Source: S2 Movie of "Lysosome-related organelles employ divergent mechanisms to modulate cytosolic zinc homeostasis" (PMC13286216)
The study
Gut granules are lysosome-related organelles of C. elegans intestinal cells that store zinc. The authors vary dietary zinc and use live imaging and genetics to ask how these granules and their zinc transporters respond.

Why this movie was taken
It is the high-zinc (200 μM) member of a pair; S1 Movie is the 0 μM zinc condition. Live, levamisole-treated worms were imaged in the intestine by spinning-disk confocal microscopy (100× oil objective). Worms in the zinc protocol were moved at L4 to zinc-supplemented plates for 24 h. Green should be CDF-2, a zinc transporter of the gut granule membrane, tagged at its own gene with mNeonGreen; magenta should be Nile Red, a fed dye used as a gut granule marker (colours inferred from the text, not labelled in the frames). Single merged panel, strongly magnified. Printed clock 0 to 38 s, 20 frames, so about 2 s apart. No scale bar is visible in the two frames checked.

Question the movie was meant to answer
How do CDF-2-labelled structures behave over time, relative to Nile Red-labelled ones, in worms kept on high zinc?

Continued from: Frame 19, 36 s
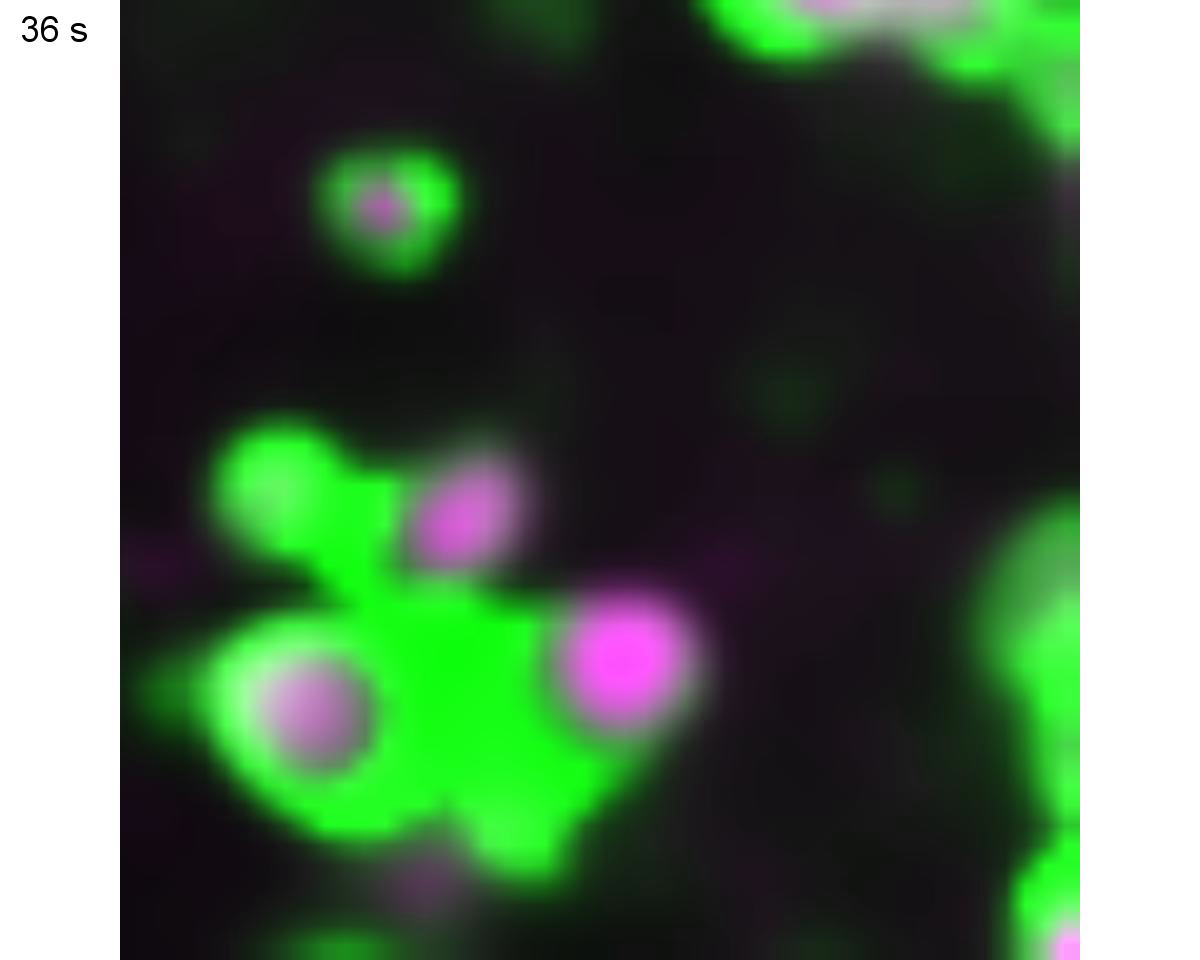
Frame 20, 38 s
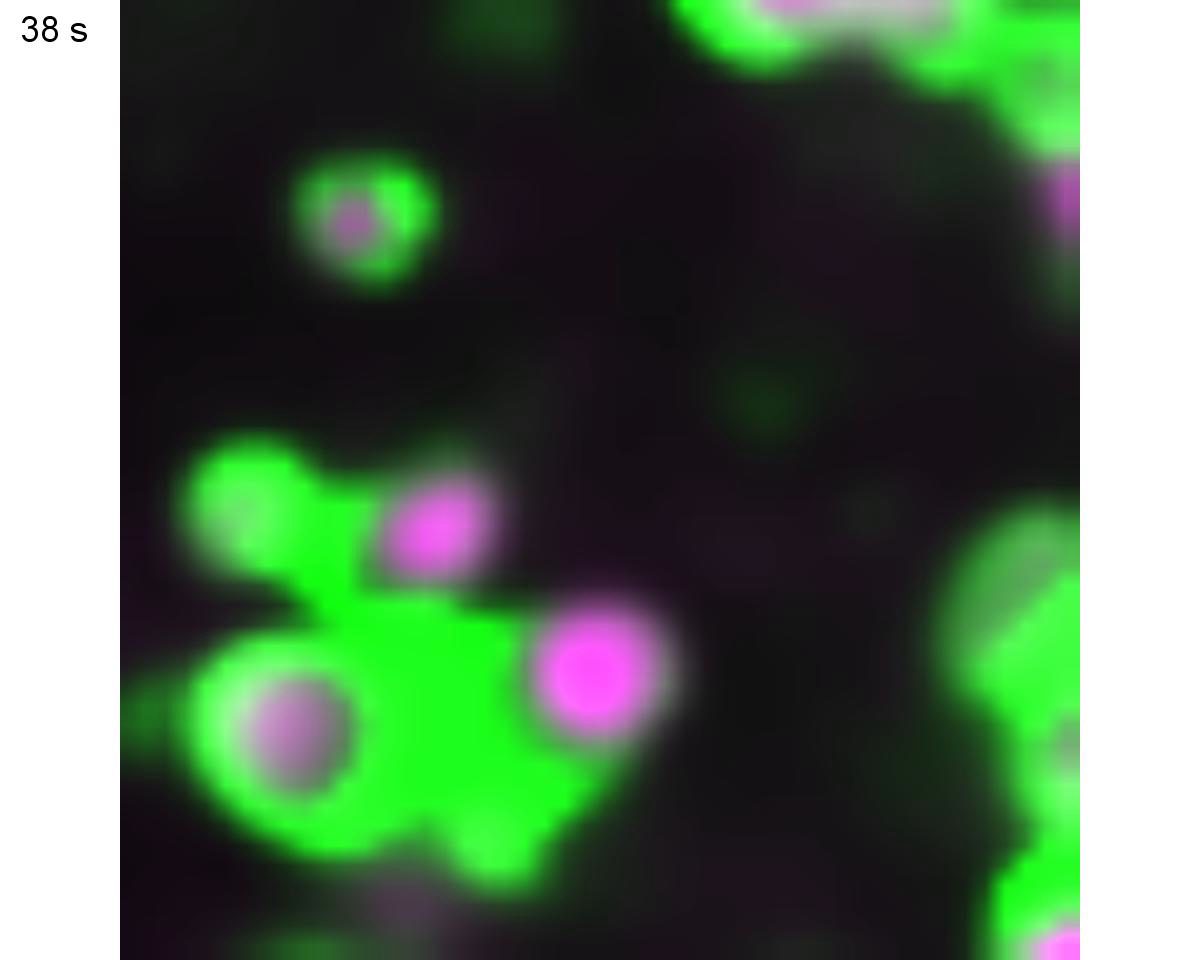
The gut granules end the movie with their compartments still partitioned: the last 2 s bring mainly more shared drift, with the cluster, small granule and neighbours moving together. The lowest CDF-2 lobe remains distinct across its shallow notch, so its softening at 36 s has not become a merger. The slender Nile Red pocket looks brighter and slightly shorter, probably from tilt or focus, while the far-edge pocket stays round and the enclosed pocket keeps its CDF-2 surround. Drift exposes another Nile Red domain beside CDF-2 in a neighbouring cluster, adding support that partitioning is not unique to one assembly.

Over 38 s, CDF-2 structures and Nile Red pockets flex and rock while remaining closely associated, without a clear fusion, fission or exchange; the one unresolved case is the faint body lost at the cluster's margin. High zinc probably favours CDF-2-rich compartments attached to Nile Red compartments: the paired 0 μM movie shows smaller, mostly separate CDF-2 granules, including one wrapped around its Nile Red, and earlier work found the expansion compartment enlarged by excess zinc [PMC13692797]. One field per condition cannot establish it. Neither marker measures zinc flux, and slower remodelling would be missed here.

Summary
The intestinal cell stores zinc in gut granules, and CDF-2 in their membranes moves zinc from the cytosol into the lumen. After a day on high zinc, the granules are already partitioned at 0 s: bright CDF-2 lobes adjoin or surround separate Nile Red pockets, which also carry thinner CDF-2 rims (marker identities are inferred). A faint CDF-2 body slips beneath the small granule between 4 and 6 s, leaves its side by 12 s and approaches the large cluster in stop-and-go steps. It stays just off the cluster to 26 s; a dim bump remains at the margin at 30 to 32 s and is gone by 34 s, so focus loss, docking and fusion are all possible. From about 14 s the granules mostly travel together, probably through intestinal or whole-worm drift. The cluster rocks by a few degrees, one way between 12 and 16 s, back by 30 s, and again between 34 and 36 s, with its lobes and necks intact, which supports physical attachment. The far-edge Nile Red pocket repeatedly lengthens and rounds, and Nile Red in the enclosed pocket dips and recovers, most strongly at 28 s when other pockets dim too, so tilt or focus could explain both. By 38 s, drift has brought in other partitioned granules, and no clear fusion, fission or exchange has occurred.

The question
The movie answers it partly. In high zinc, CDF-2 structures flex and rock but stay closely associated with Nile Red pockets for 38 s, and the brightest CDF-2 and Nile Red stay in separate domains. The frames at 0, 12, 24, 30 and 38 s show the same lobes and pockets persisting; those at 12, 16, 30 and 36 s show the cluster rocking as a unit. Only the faint body clearly moves independently, mainly from 4 to 16 s. In the paired 0 μM movie, smaller CDF-2 granules, one wrapped around its Nile Red, hold their places with little drift, and a faint CDF-2 punctum only jitters. That contrast fits earlier work in which excess zinc enlarged the expansion compartment [PMC13692797], but one field per condition cannot show that zinc causes the form or its stability. The movie also cannot show that attached compartments share a lumen, or that zinc moves. Bright CDF-2 signal, a single focal view and 2 s sampling could hide internal membranes or brief contacts.

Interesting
1. The large cluster has several CDF-2 lobes with three bright and two faint Nile Red domains in or beside it, more than a simple bilobed granule. It could be several granules docked together or incompletely fused. The arrangement is clear, its origin uncertain. Photobleaching one lobe and watching recovery, plus correlative electron microscopy, would test membrane continuity.

2. CDF-2 outlines a rim in the small granule and around the edge Nile Red pockets but appears to fill the cluster's lobes. Much of the lobes' signal is at the display's ceiling, so saturation and out-of-focus membrane may be enough; internal membranes or packed vesicles remain possible (low confidence). Lower-exposure super-resolution z-stacks or electron microscopy would distinguish them.

3. One faint CDF-2 body, without visible Nile Red, roams and is lost at the cluster's margin, while another stays at the cluster's flank from 0 to 38 s. Earlier work described CDF-2-positive, LysoTracker-negative vesicles in excess zinc and proposed that they fuse with the expansion compartment [PMC13160143]; the roaming body could be one, though fusion is not shown, and the flanking body may be an out-of-focus lobe. The different motion is fairly certain, the carrier role a guess. Faster volumetric tracking with motor or microtubule disruption would test it.

